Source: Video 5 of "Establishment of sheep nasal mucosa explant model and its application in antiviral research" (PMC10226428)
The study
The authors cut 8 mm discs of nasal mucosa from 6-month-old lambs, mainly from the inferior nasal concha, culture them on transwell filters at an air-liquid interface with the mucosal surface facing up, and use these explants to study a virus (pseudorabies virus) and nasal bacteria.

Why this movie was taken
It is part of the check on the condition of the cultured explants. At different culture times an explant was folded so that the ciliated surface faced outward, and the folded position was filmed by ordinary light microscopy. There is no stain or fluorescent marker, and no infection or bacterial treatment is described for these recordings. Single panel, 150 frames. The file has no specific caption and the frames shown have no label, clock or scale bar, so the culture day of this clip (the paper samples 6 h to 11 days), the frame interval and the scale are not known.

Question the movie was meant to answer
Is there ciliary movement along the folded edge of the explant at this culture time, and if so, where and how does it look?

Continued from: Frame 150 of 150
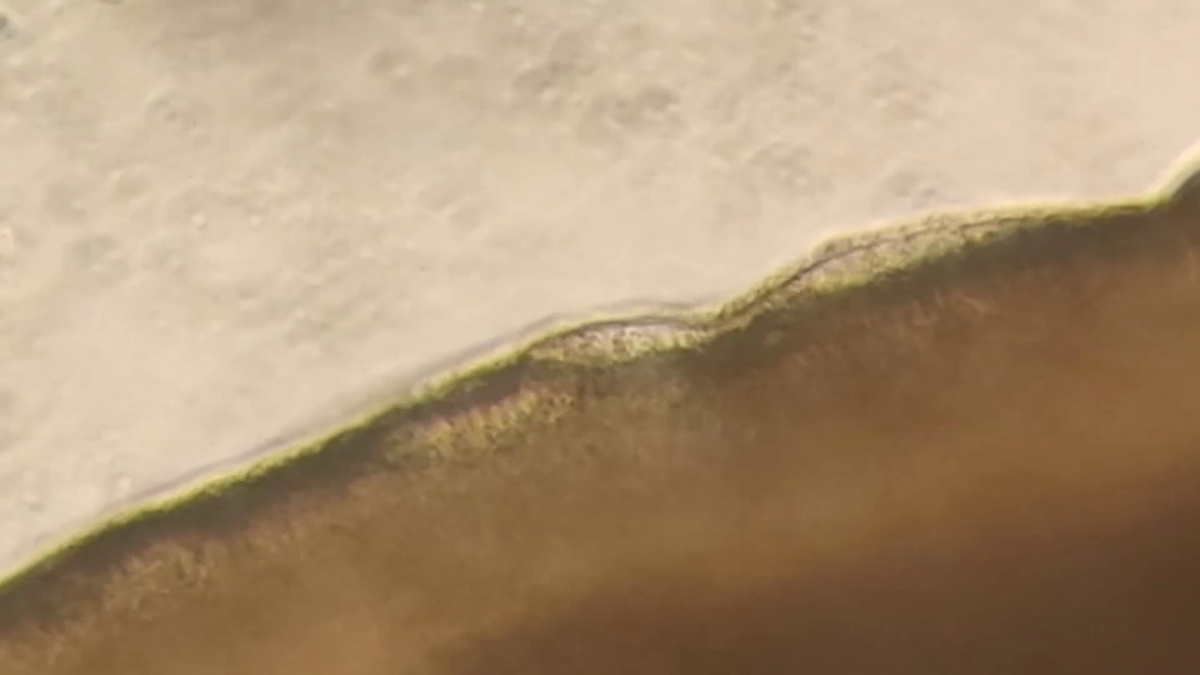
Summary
In nasal mucosa generally, ciliated cells move mucus by beating slightly out of phase, which requires ATP, intact cells and a watery layer. Here the folded explant shows its epithelial border in profile. Throughout frames 1 to 150, the fringe along the straight stretch and along the second bulge rearranges its fine oblique streaks with a loose rhythm of about four to five frames per cycle, much more strongly than the tissue beneath. This very probably reflects beating cilia. The smooth line over the first bulge shows little of it.

The surrounding fluid moves toward the notch. A two-lobed body, perhaps shed cells, travels close to the surface from about frame 28, slows at the dip between the bulges, and probably continues as a blurred shape along the second bulge to the notch by about frame 83. It keeps an even pace in frames 39–52, while bodies farther out move at about 60% of its speed and stall at times. A ring-shaped body (frames 70–126) and a dark speck (about 112–143) travel farther out, and at frames 109–120 the outer fluid jerks backward and forward. The outer fluid therefore carries a disturbed bulk current, while travel beside the fringe is better explained with a ciliary contribution. Both bulges stay attached, and no tear or obvious shedding appears. Slow displacement of the whole preparation is drift, not contraction. Elapsed time is unknown because the frame interval is not given.

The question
Largely answered: ciliary movement is very probably present along the straight stretch and along the outer edge of the second bulge toward the notch, in every part of the clip. It looks like fine oblique streaks that change lean and spacing, confined to the rim, including when no body is passing and when the far fluid reverses. It is weak or absent over the first bulge's smooth outer line. The streaks tend to shift from frame to frame away from the notch, opposite to the flow, so neighbouring cilia seem partly coordinated; if the true beat is faster than half the frame rate, that apparent direction and rhythm would be false. Single strokes and frequency in hertz are unresolved, and compression or light passing through cilia may add the weaker flicker seen beneath the rim. Mucus clearance is not demonstrated. The culture day is unknown, so this clip cannot show how long beating lasts.

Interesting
1. The surface has two persistent bulges over translucent pockets. The second carries a beating fringe outside a sharp outline, so it is probably raised ciliated epithelium; the first has a smooth line with little beating and could be a mucus film, a wrinkle or epithelium that has lost its cilia. Confidence is moderate for the second, low for the first. Sectioning the same site and staining for cilia, basement membrane and mucins would distinguish these.

2. The apparent wave runs against the flow beside it. That is the classical antiplectic picture, but in excised tracheas, including sheep, waves were found to run with mucus transport [PMC8827335]. Confidence is low because the sampling is coarse; filming at several hundred frames per second would settle the direction and give the beat frequency.

3. Bodies near the surface move faster and more evenly than those farther out. A ciliary drive predicts this, but differing depth could mimic it. Tracking beads at several depths, before and after stopping cilia with a dynein inhibitor or fixation, would separate ciliary flow from a bulk current.

